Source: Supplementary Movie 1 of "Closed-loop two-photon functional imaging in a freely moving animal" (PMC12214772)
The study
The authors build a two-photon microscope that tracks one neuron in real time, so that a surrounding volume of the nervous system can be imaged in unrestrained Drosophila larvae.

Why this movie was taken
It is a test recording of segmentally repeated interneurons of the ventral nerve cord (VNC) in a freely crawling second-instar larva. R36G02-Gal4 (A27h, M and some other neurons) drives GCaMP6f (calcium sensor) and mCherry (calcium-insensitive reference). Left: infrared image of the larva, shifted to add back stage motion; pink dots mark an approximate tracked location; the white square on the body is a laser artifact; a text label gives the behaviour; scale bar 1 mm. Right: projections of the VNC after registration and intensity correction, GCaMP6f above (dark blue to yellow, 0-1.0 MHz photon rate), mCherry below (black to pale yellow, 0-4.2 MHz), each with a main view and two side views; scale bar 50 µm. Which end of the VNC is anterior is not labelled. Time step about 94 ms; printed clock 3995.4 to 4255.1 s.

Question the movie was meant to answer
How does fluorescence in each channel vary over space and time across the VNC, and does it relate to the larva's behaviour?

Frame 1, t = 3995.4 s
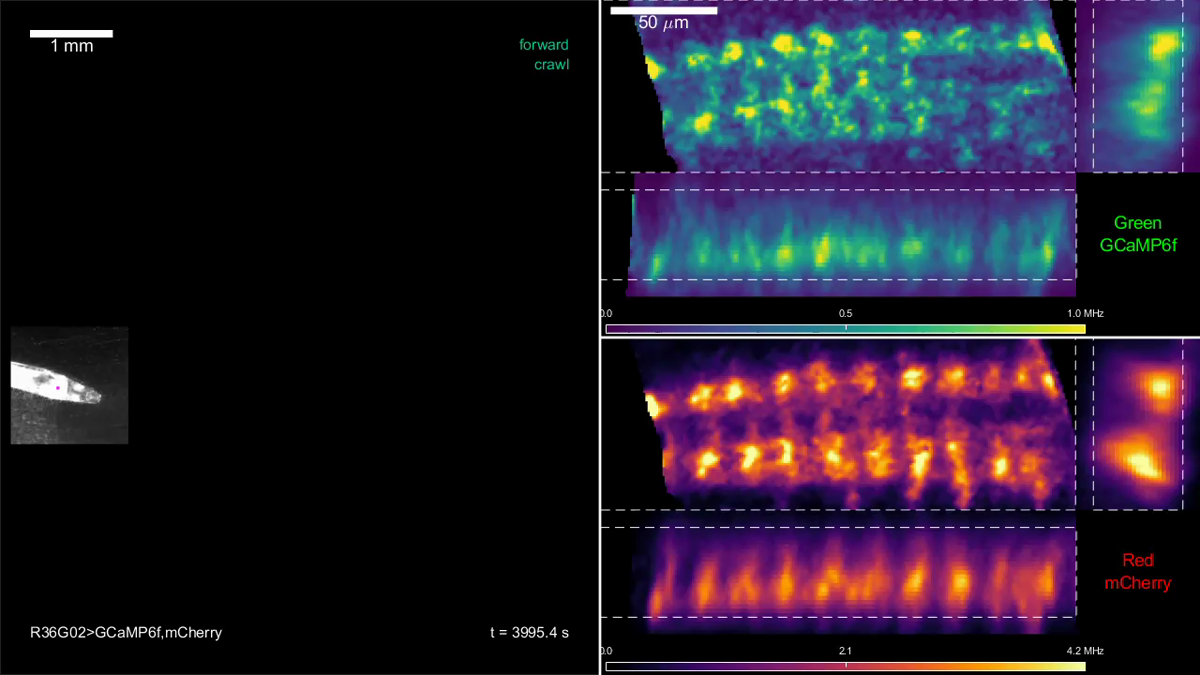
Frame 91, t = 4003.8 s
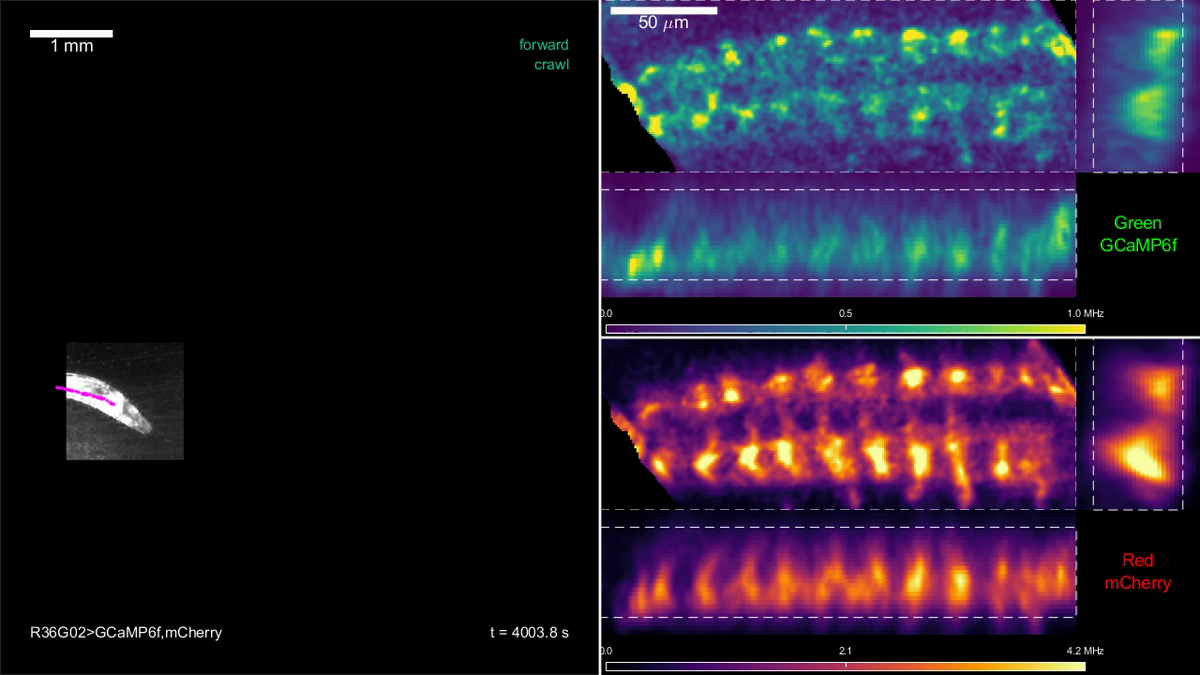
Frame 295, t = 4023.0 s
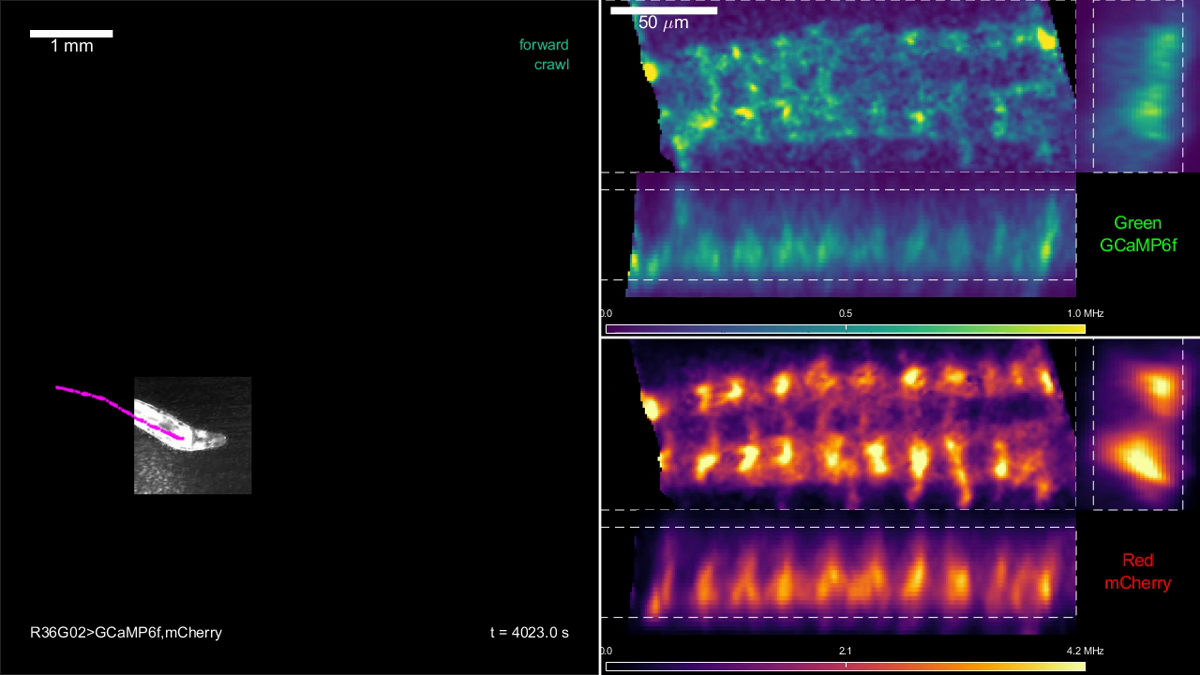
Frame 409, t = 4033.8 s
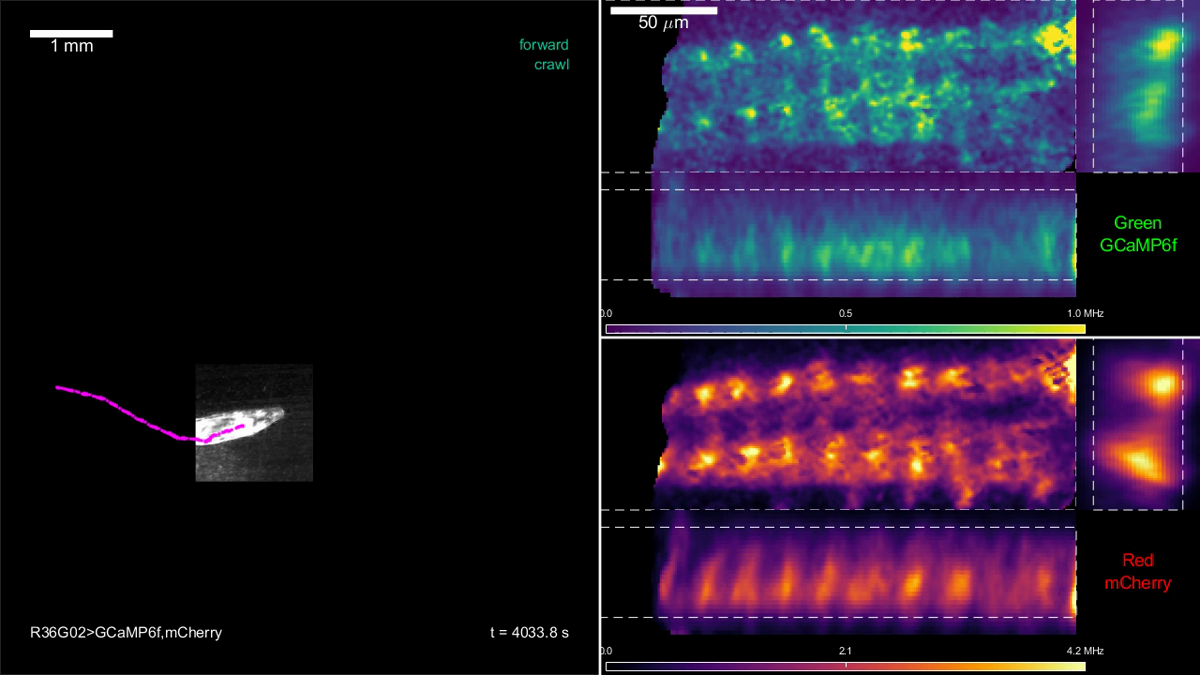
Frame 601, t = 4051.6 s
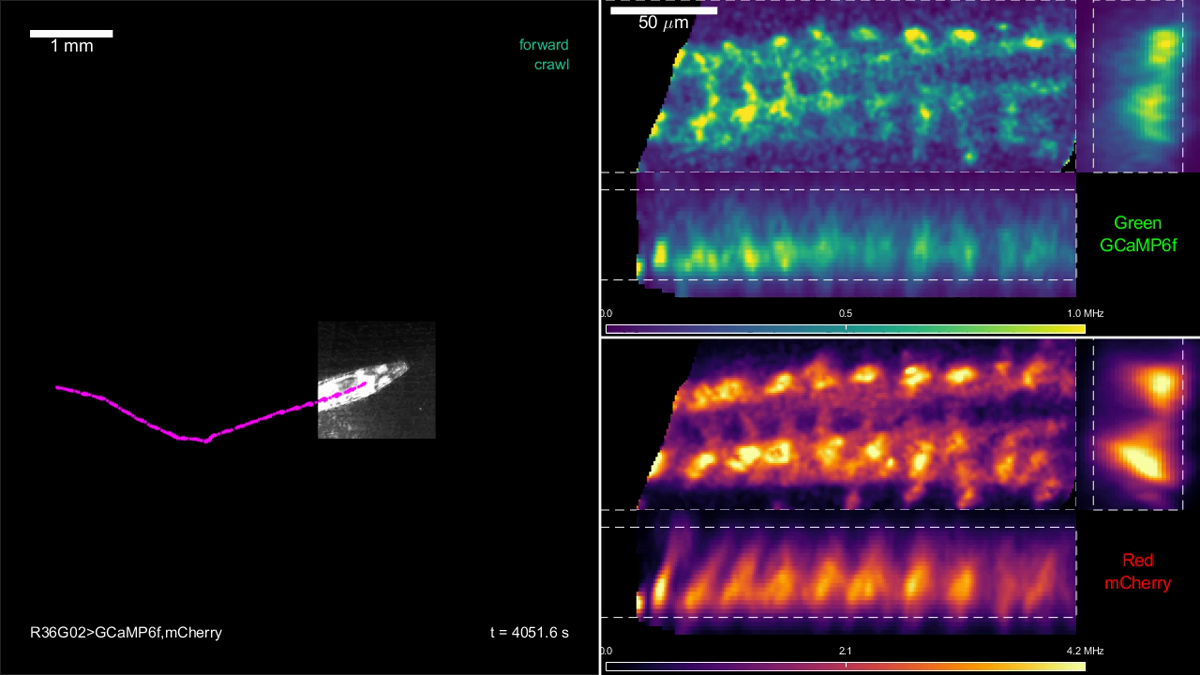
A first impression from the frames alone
Forward and backward waves recruit different compartments of the same driver pattern. Seen: forward waves light rungs joining the rows (4051.6, 4080.2, 4107.0 s). Backward waves mainly light outer clusters with weak rungs (4136.5, 4203.0, 4210.5, 4218.0 s). Rungs return with the forward waves at 4151.5 and 4240.5 s. Known: A27h is reported as forward-active and not backward-active. Inference: A27h could supply the rungs, and M or other labelled cells the backward signal. Alternatively, one population changes its balance of somatic and neuritic calcium with direction. That would imply direction-dependent input or presynaptic inhibition and is less expected.

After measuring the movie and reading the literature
Forward and backward crawling light different nerve structures
In one freely crawling fly larva, forward waves brighten the fibres that cross the nerve cord's midline while backward waves leave those fibres dim and brighten outer cell bodies instead, as the paper itself reports.

Two limits come first. All the evidence is one larva, and no line labelling a single cell type was imaged, so which cells carry each signal is untested.

Larvae crawl forward with a wave running tail to head along the nerve cord and backward with one running head to tail. This driver labels A27h, whose fibres cross the midline as rungs, and M (A19f), whose bodies touch A27h's but whose fibres do not cross. The first reader saw rungs light in forward waves and outer clusters in backward waves.

That is there. The rung-to-lateral ratio exceeds every backward value in 38 of 38 forward waves, against 11 backward waves, with or without mCherry correction. The eight later forward waves have similar periods to the backward ones and still separate. Movie 3's averages of the same larva show the same. Both of the reader's refuting conditions therefore fail here.

It needs narrowing. Rung amplitude alone separates the later forward waves completely in four of five segments, but in only 4 of 8 waves at the anterior one. The backward excess belongs to the lower-row lateral clusters in middle segments; the upper row is not clearly direction-selective. Lateral clusters also respond forward. Red dips accompany strides, in my traces and in the paper's Fig. S2f, and backward clusters are partly saturated on the display (14-29% of pixels), which understates the contrast. The GFP movie has no backward crawling and cannot test direction.

The best explanation is A27h in the rungs and M in most of the backward lateral signal. A27h is forward-only in fictive crawling (PMC4829418) and is inhibited through MDN and Pair1 (PMC6097840); M is reached through A18b. One population changing its balance between body and fibre is less likely but not excluded.

The paper already reports this. Fig. 2 shows weak rungs in reverse, Fig. 3 the separate maps, Figs S1-S3 the controls, and the review file the same rival.

What remains is small. In 7 of 8 later forward waves lateral clusters respond more than in any of 30 earlier ones, peaking after the rung in 7 of 7 measured. This disagrees with the phrase 'inactive during forward crawling' but agrees with the paper's earlier mention of forward lateral waves. Speed, elapsed time, sensor summation, slower body calcium and mixed A27h bodies cannot be separated here. A sparse M line at several forward speeds would decide. I score the finding low: sound, and already published.

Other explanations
One population with direction-dependent body/fibre balance (0.12). For: lateral clusters also respond forward and lag the rungs. Against: backward clusters bright with weak rungs, and A27h reported forward-only. Not tested; the authors name and reject it.
Another labelled type such as A03g (0.05): authors say its bodies lie in a ventral plane not imaged. Not tested.
Motion or focus (0.02): for, mCherry falls with strides, and Fig. S2f shows the paper's own lateral VOI dropping from about 6 to 4 MHz red at backward strides, with some lateral spots in the backward red PCA map. Against, these are dips; the contrast holds 38 of 38 after mCherry division, and red has no rung pattern. No GFP larva with backward bouts was available to me.
Stride period or sensor summation as the whole cause (0.01): period-similar forward strides still separate from backward, 8 of 8.

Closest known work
Nearest opened: PMC12214772 itself (passages, Figs 2-3, S1-S3): same larva and same finding; nothing of the main claim is left as new. What is left is only the stronger, later lateral signal in the later slow forward strides, which the paper pools.
PMC4829418 (opened, passages): same driver, A27h forward-only in fictive locomotion; no separate backward lateral cell in passages read.
PMC6097840 (opened, passages): MDN-Pair1 inhibition of A27h, backward A18b; M not covered in passages read.
PMC6572865 and PMC10303936: abstracts seen in search only, not opened.
Zeng 2021 (A27h/M coupling) and the Jonaitis preprint (A19f active in both fictive directions): not found in my searches; known only through the source text and review file.

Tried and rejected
Whole-cord wording: narrowed, since the anterior rung separates only 4 of 8 late waves and posterior lateral and upper-row clusters show no clear backward excess. First lateral boxes overlapped medial bodies, so moved; same outcome. Pixel maps put late forward between early forward and backward (correlations 0.65 early-late, 0.57 late-backward, 0.37 early-backward), against two fixed patterns. Lateral amplitude rises with wave delay (rho 0.74 all forward, 0.60 before 4112 s), but rung amplitude rises too (0.84 before 4112 s) and fast waves are undersampled, so speed tuning is not claimed. GFP movie as a direction control: no backward bouts. My earlier statement that saturation is negligible was wrong for backward lateral clusters.

